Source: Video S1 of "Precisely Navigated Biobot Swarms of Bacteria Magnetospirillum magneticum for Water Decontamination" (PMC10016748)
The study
The authors grow Magnetospirillum magneticum strain AMB-1, a bacterium that makes chains of magnetite crystals (magnetosomes) inside the cell. They test whether its motion can be controlled with a custom-made magnetic field, and whether it can be used to take the pesticide chlorpyrifos out of water.

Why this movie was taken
It shows what the authors call "arbitrary motion" of the bacteria; the directional steering tests are in separate movies. The text does not say outright whether the coils were off here. Cells were centrifuged out of culture and moved into each liquid, then filmed on an inverted Nikon microscope (100×). There is no mention of a fluorescent marker or stain; the small dark or bright shapes on the grey background are seen by transmitted light. After a title card there are four panels: distilled water (DW, top left), growth medium (top right), tap water (bottom left) and river water (bottom right). Scale bar 10 µm. No clock is printed, and the frame interval is not given.

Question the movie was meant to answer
How, if at all, do the bacteria move in each of the four liquids?

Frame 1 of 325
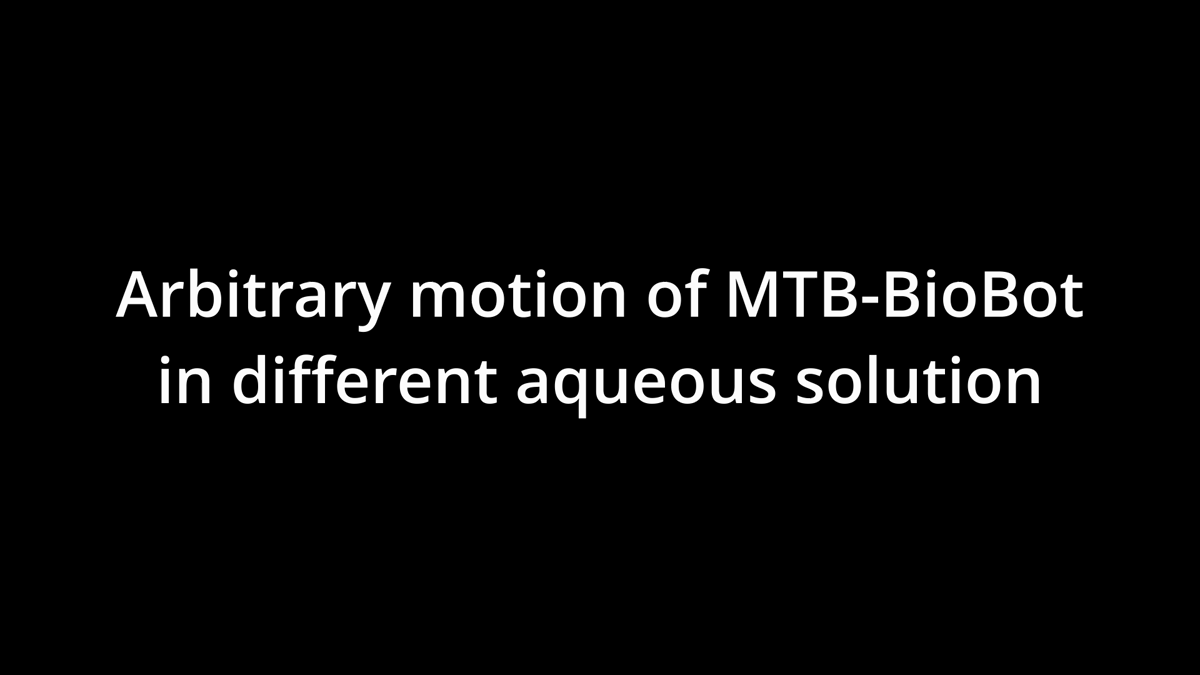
Magnetospirillum magneticum AMB-1 is a helical, freshwater bacterium a few micrometres long, known from other work to carry a flagellum at each pole. Ion flow across the inner membrane turns the flagellar motors, the corkscrew body counter-rotates, and switching motor direction lets the cell reverse without turning around. Inside, membrane-bound magnetite crystals are held in a chain along the cytoskeletal filament MamK, making the cell a tiny compass needle. A field only torques and aligns that needle; the flagella supply the thrust. In sediments, this alignment works with oxygen sensing to help this microaerophile find low-oxygen water.

The experiment asks whether cells spun out of culture still swim in distilled water, growth medium, tap water and river water. These liquids probably differ in osmolarity, ions, energy sources and oxygen, any of which could affect membrane energy or motor switching. A living swimmer should make sustained, directed runs or reversals, whereas a stalled cell would only jiggle by Brownian motion or drift with its neighbours in the flow. Whether the coils are off is not stated, and Earth's field could still bias the cells' headings.

The opening frame is only a title card, so it shows no cells and the bacteria's state is still unknown; "arbitrary motion" is the authors' description.

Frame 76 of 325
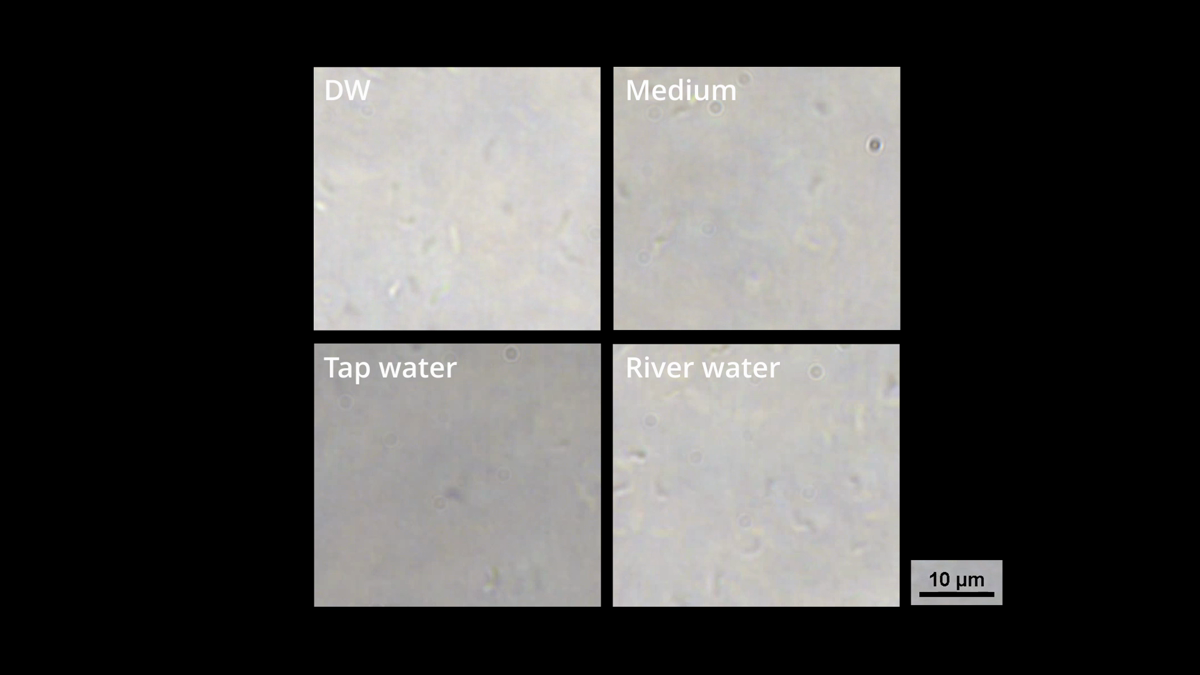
AMB-1 cells are present in all four liquids, and they keep the short, curved form expected of a spirillum, roughly 2–3 µm long. Even in distilled water many still look like discrete, elongated cells, so there is no sign of mass bursting. The peptidoglycan wall probably holds against the turgor created when water enters, although shape alone does not show that a cell is energised or its motors are turning.

The cells point in many directions within a panel, notably in river water. A strong uniform field would tend to line up their magnetosome chains, so this fits weak or no steering, but a single view cannot prove it. Some cells look dark and others bright, probably because they lie at different depths. Fewer are visible in tap water, which may reflect loading or focus rather than survival. The faint rings repeat in the same arrangement between panels, so they are specks in the optics, not cells.

Swimming cannot yet be judged, because the previous frame held no cells to track.

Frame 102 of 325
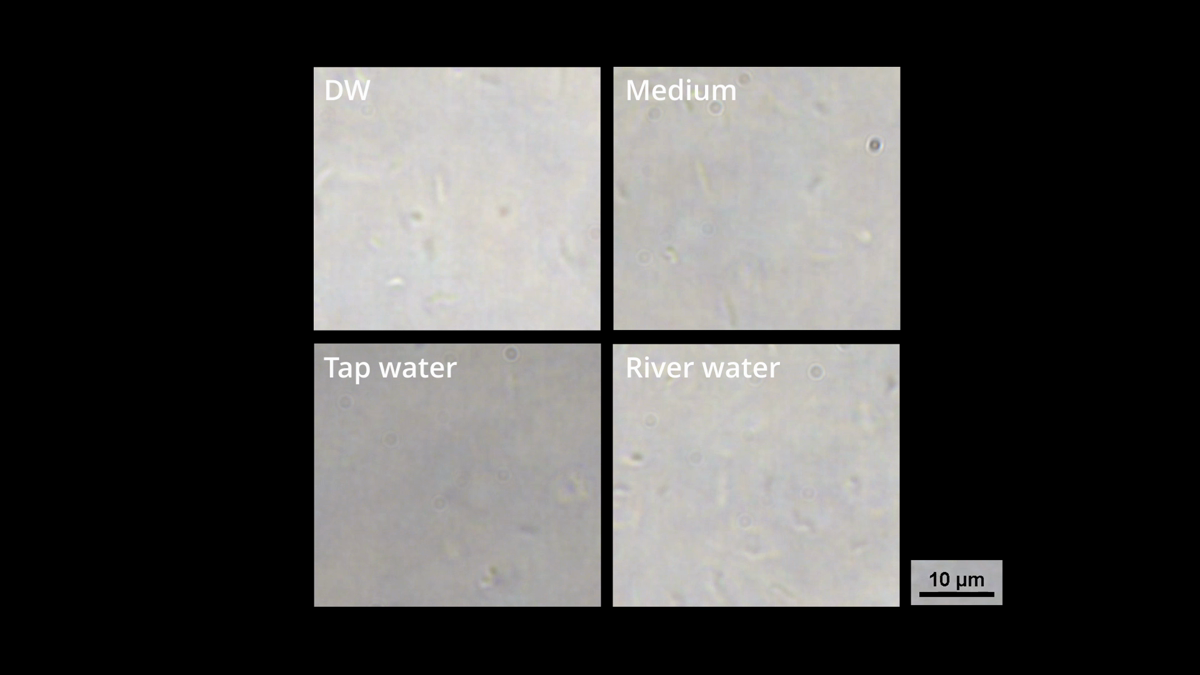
AMB-1 cells are already swimming in all four liquids, so their flagellar motors probably kept enough membrane energy through the transfer. In distilled water, several elongated cells run 7–13 µm along their long axes, some climbing away from the group while another crosses them at a wide angle. In tap water, a dark cell makes the longest straight run, about 19 µm with its body along its path, and a second travels about 10 µm obliquely past a fixed pair. In medium, one cell covers about 9 µm. In river water, two faint, elongated cells slide 7–9 µm in nearly opposite directions.

Shared drift cannot explain such unlike headings, and steady progress of this length is unlike Brownian jiggling. Since distilled water supplies essentially no nutrients, respiration of stored reserves is my guess for the energy source. The spread of headings also argues against strong common steering, although bipolar cells can swim either way along a field line.

A bright cell in distilled water swings from oblique to nearly horizontal with little displacement, which could be thermal rotation or a partly tethered cell. In river water, several cells hold position, perhaps stuck to glass. Speeds cannot be given without the frame interval.

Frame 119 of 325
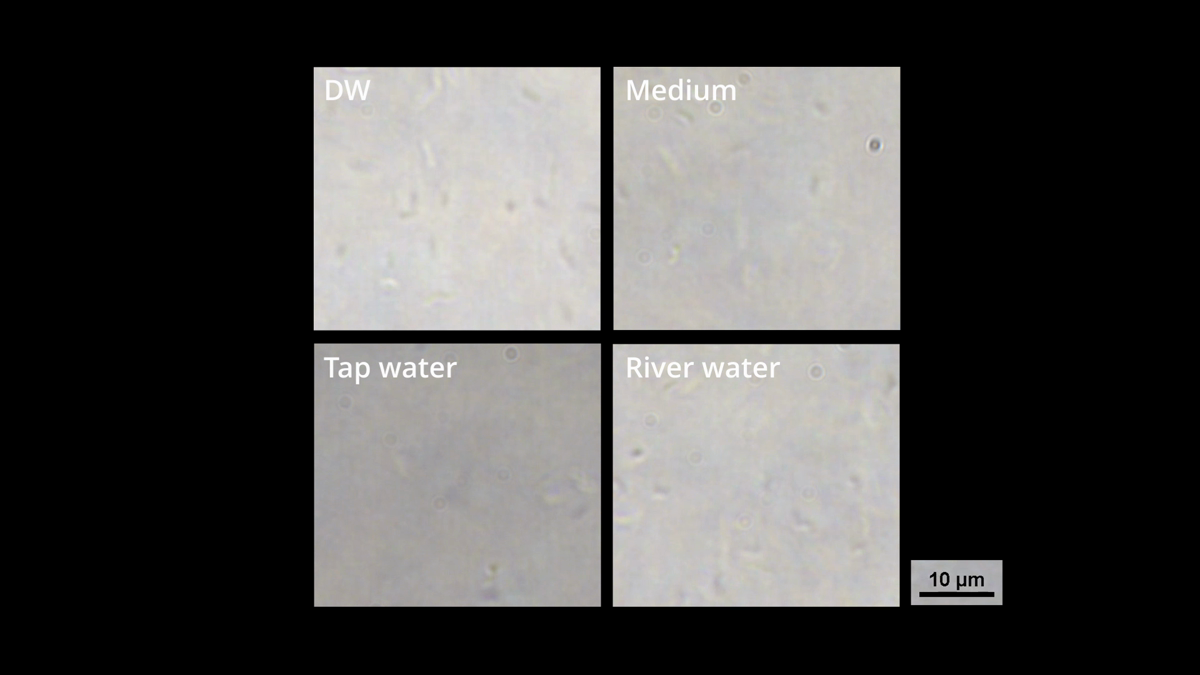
AMB-1 keeps swimming in every liquid, with steady thrust that carries cells well past their neighbours. In distilled water, one dark, elongated cell runs about 13 µm lengthwise while a bright one runs about 11 µm on a nearly opposite course, and others hold their sites. Such unequal paths argue against bulk flow.

In medium, an elongated cell crosses about 20 µm with its body along its path and passes close to another heading the other way, while a compact cell curves off for about 7 µm. In tap water, a faint cell advances obliquely for about 14 µm and a dark one moves about 8 µm on a different heading; the fixed pair stays put, so flagellar propulsion is the likely cause there too. In river water, a faint rod slides about 7 µm along its long axis and a second cell runs a similar distance sideways, among several fixed cells.

The motors probably still draw on a proton motive force. Cells without net progress may be stuck, weakly energised or pushing out of the plane. No clear reversal is visible.

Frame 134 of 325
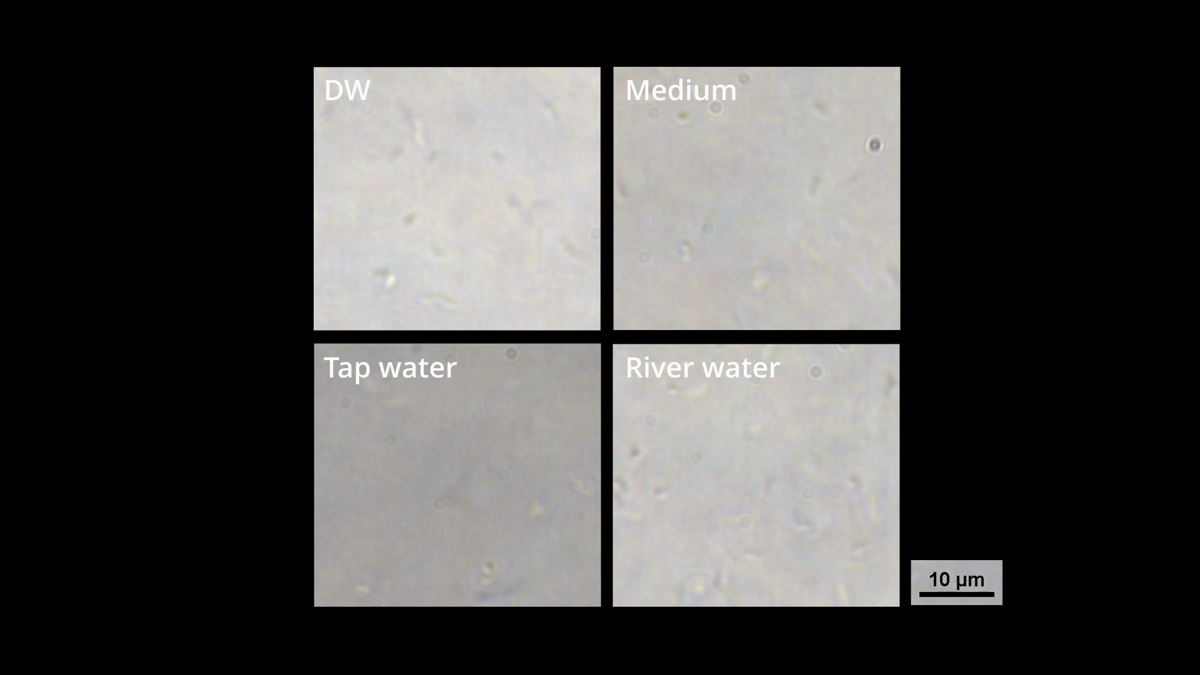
Swimmers and anchored cells coexist in distilled water. One dark cell climbs steadily for about 15 µm, and at least three others travel 6–7 µm on differing headings, while several neighbours stay put. Those neighbours may be stuck to the glass, so their stillness alone cannot exclude flow; the differing paths are the better evidence for flagellar thrust.

Medium shows a striking turn: a dark cell runs about 18 µm and swings through roughly a right angle, its body following the curve. Drag near the glass or rotational diffusion could bend its path. In tap water, the faint cell continues its oblique run for another 11 µm, and a bright one enters and advances about 6 µm in a different direction.

A bright, elongated cell in distilled water shrinks to a compact, brighter spot without travelling, and the dark patch beside it swings partway round. The bright cell has probably tipped on end, perhaps held at one pole while a motor or thermal motion pivots it; the patch could be a second cell.

River-water cells mostly hold their sites, with only short, faint moves of about 4 µm, so thrust there is less clear in this stretch.

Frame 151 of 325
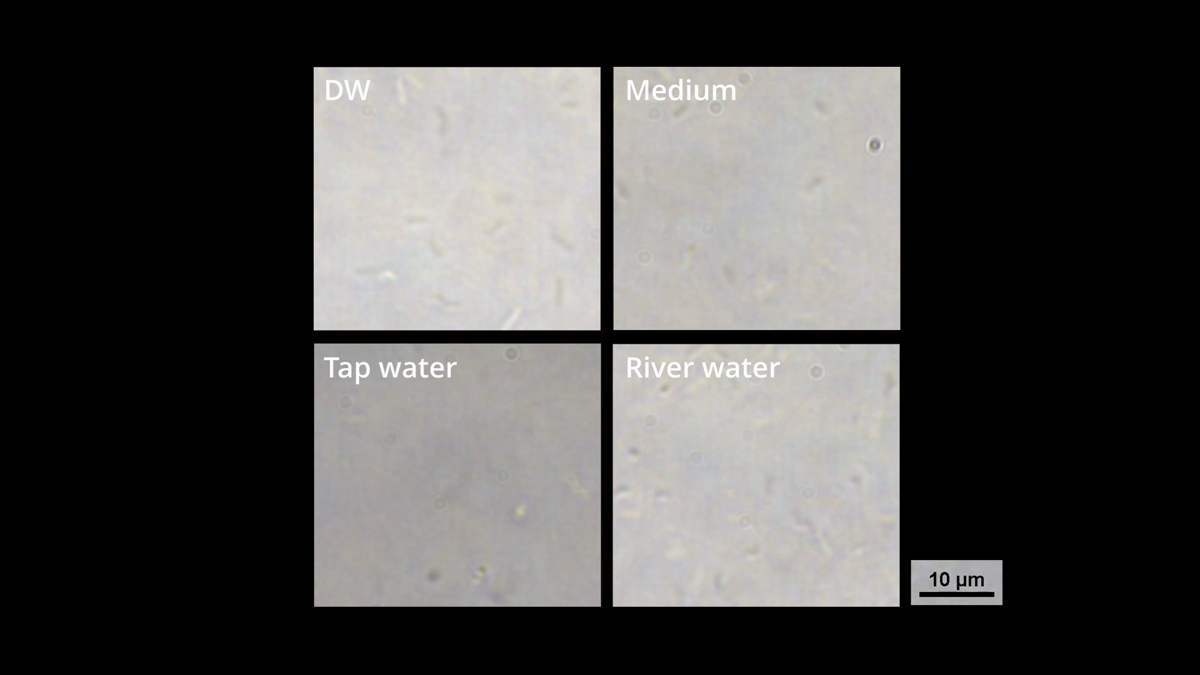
AMB-1 in distilled water gives strong evidence of flagellar propulsion. Two elongated cells a few micrometres apart travel in nearly opposite directions, each along its own long axis: one enters view and advances about 4–5 µm, while the other glides past it and partly leaves. Bulk flow could not easily produce these paths. A third cell leaves a cluster and runs diagonally for about 18 µm. Thrust from rotating polar flagella is the likely cause.

In medium, a dark cell enters and curves between fixed neighbours for roughly 15 µm, its body turning with its path. In tap water, a cell that was bright darkens as it shifts through focus and arcs for about 9–10 µm, while another merely creeps about 2 µm. In river water, two elongated cells each advance about 7 µm on similar headings past neighbours that stay put, so swimming there is clear again.

The compact bright cell in distilled water lengthens again without moving away, supporting the reading that it had tipped on end. The patch beside it is now a separate, elongated cell lying end to end with it.

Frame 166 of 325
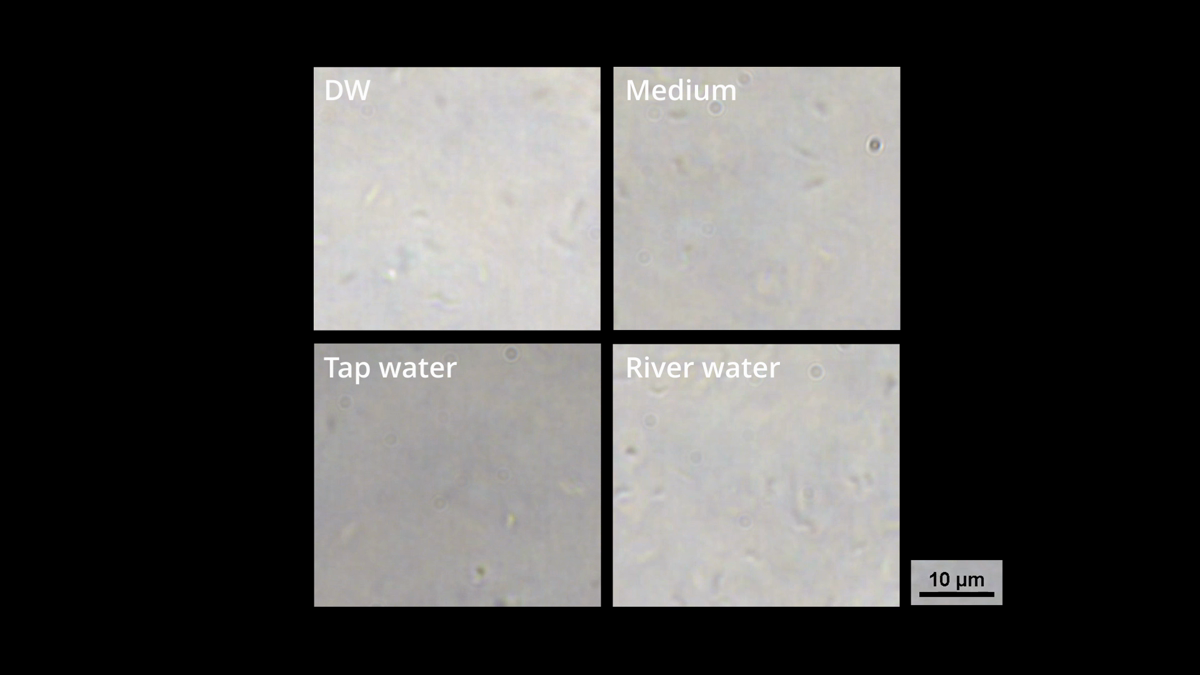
AMB-1 in medium makes the clearest run here: a dark cell climbs about 10 µm along its own axis past a fixed cell, then slows and becomes compact. It has probably tipped in depth or paused; the two cannot yet be separated. A neighbour near the end of its path turns from oblique to flat in place.

Distilled water continues to combine free runs with fixed cells. A bright, elongated cell comes into focus and starts obliquely along its long axis, covering about 4 µm; three others run 7–8 µm, one of them passing close beside the tipped cell. At least four neighbours stay within about a micrometre. The tipped cell shortens again to a bright spot without leaving, so attachment at one pole fits better than a passing swimmer.

In tap water, three cells travel about 5–7 µm each on different headings: one enters obliquely, another descends almost at right angles to it, and a dark one closes on the fixed pair. Such spread favours flagellar thrust over drift. In river water, one cell advances about 10 µm before reaching the edge of view and an elongated one continues about 6 µm lengthwise, while most others hold position.

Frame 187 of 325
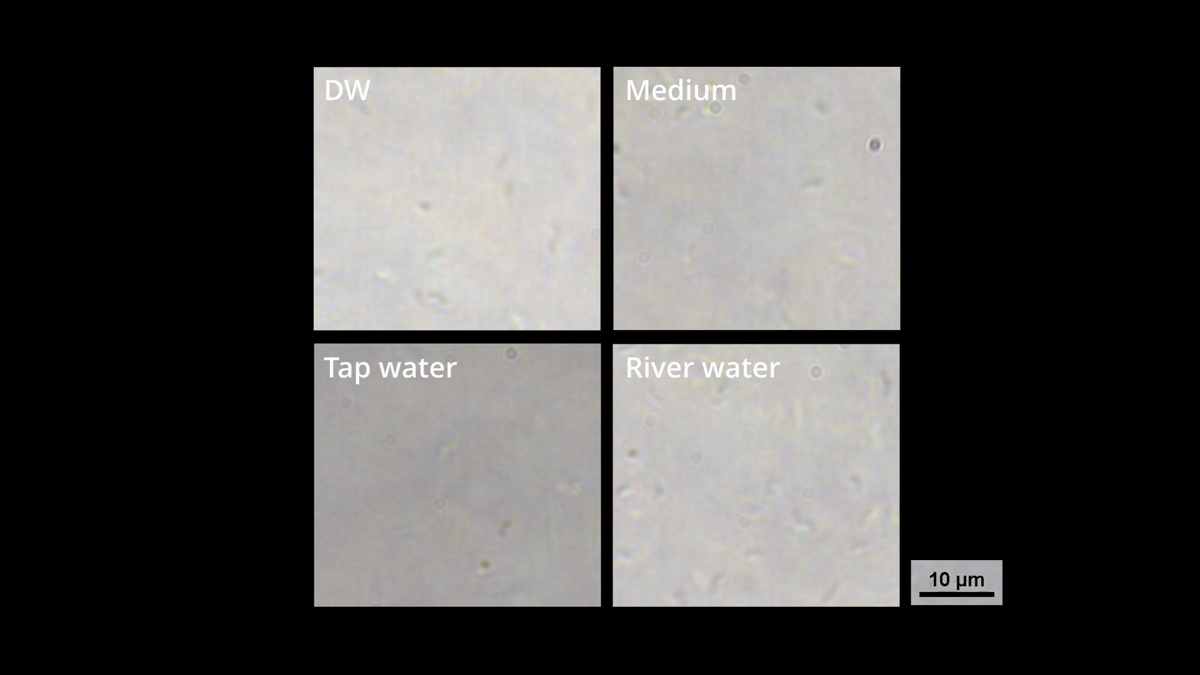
AMB-1 in medium reverses. The dark cell that had climbed and paused turns compact for a few frames, then backs away along nearly the same line, about 170° from its approach, and runs about 20 µm with its body aligned to its path. Switching motor direction, so the flagella push the other way, would do this without a U-turn. The brief end-on pose means a flip in depth cannot be fully excluded. Run-and-reverse swimming is known in this genus; in one study about 5% of AMB-1 in growth medium reversed while in view (PMC11293504).

Swimming is strong in tap water too. A faint cell advances obliquely for about 16 µm, another enters on a similar heading for about 12 µm, and two more run 9–12 µm downward across them, while the fixed neighbours shift only 1–2 µm. Drift could not produce both courses.

In river water, the elongated cell continues about 10 µm lengthwise, and another curves about 15 µm past fixed cells. In distilled water, the bright cell extends its oblique run by about 16 µm, then fades, while the tipped cell lengthens again in place. Proton motive force probably still powers the motors.

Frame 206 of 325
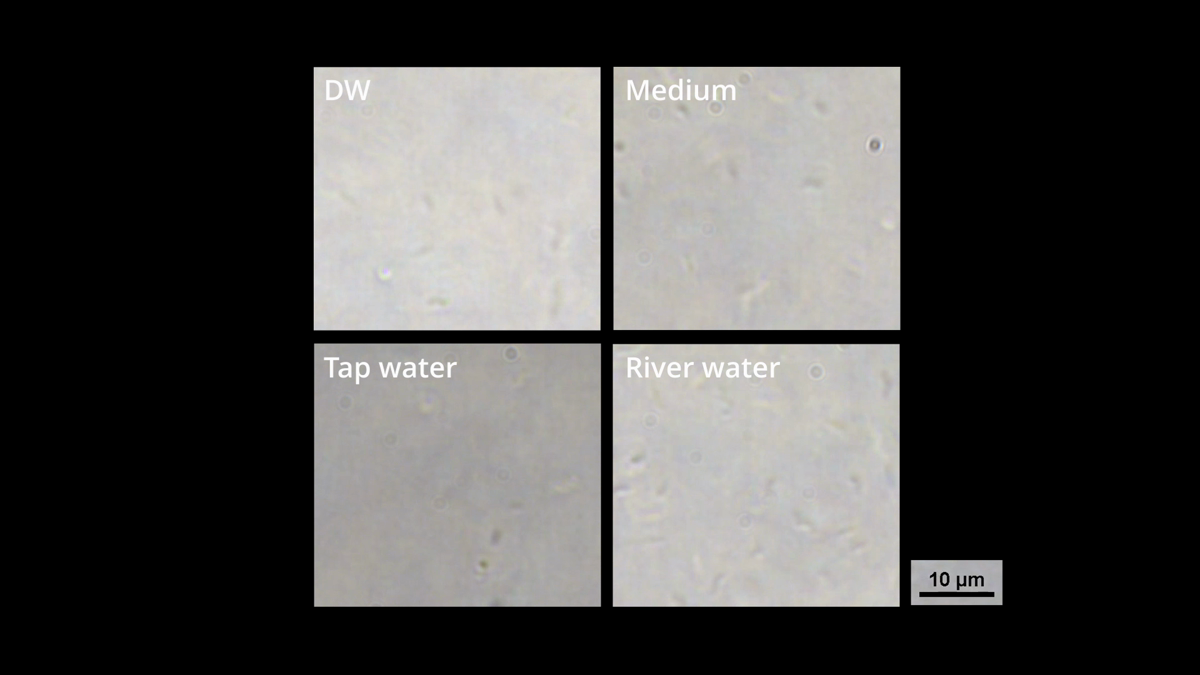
AMB-1 in tap water sustains two long runs. One cell travels about 15 µm lengthwise, passing just beside a fixed neighbour that stays put, and another goes about 14 µm obliquely on a diverging course. Steady, unlike paths past fixed cells are what rotating polar flagella would give; the fixed neighbours turn and creep by only a micrometre or two.

In medium, three cells run 10–14 µm in three directions: one crosses sideways past the cell that turns in place, one climbs obliquely, and a faint one descends. A forked shape also emerges, probably two cells overlapping; division cannot be inferred.

In distilled water, a dark cell leaves the neighbourhood of a curved, fixed cell and moves about 16 µm past the tipped cell, which becomes compact again without leaving. That strengthens the attachment reading.

In river water, one elongated cell runs about 10 µm and another about 7 µm. A dark cell that has kept one site alternates between a compact spot and an oblique rod, so it is probably held near one pole and rocking as its motor or thermal motion pivots it. The mixture suggests that adhesion, as well as motor energy, limits net travel.

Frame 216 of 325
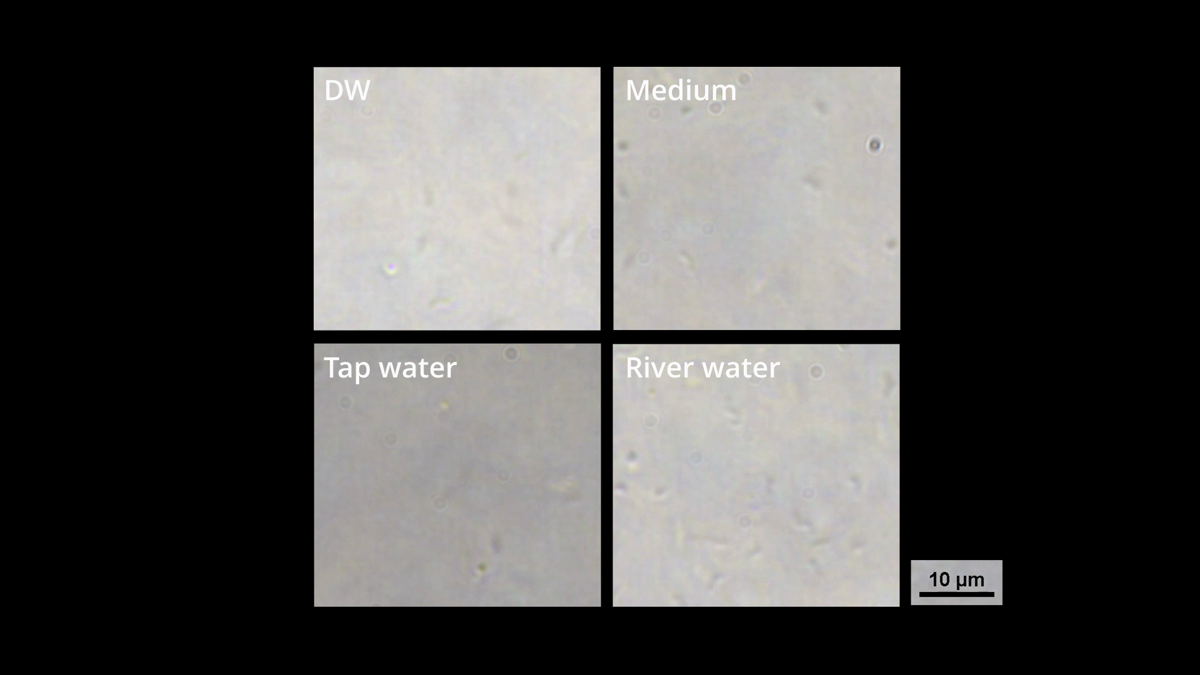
AMB-1 in river water gives a clear example of propulsion. An elongated cell advances steadily for about 8–9 µm along its own long axis, passing neighbours that barely shift, and a second cell covers about 9 µm on a different heading. The first body stays aligned with its path, as expected if rotating polar flagella push the corkscrew body forward. The dark river-water cell returns to a compact spot at the same site, which supports a hold near one pole.

In tap water, the cell that had passed a fixed neighbour keeps going for about another 8 µm at a steady pace, and a second continues about 6 µm out of view. A small bright cell moves sideways only about 2 µm, and the fixed pair hardly moves, so flow is a poor explanation for the runs.

In medium, two cells each travel about 5–6 µm in unlike directions. The forked shape loses its form within a few frames, fitting two cells that briefly overlapped. The flat cell tilts in place.

In distilled water, three neighbours of the tipped cell run 6–10 µm, while it stays compact but shifts about 1 µm, so any attachment is probably loose.

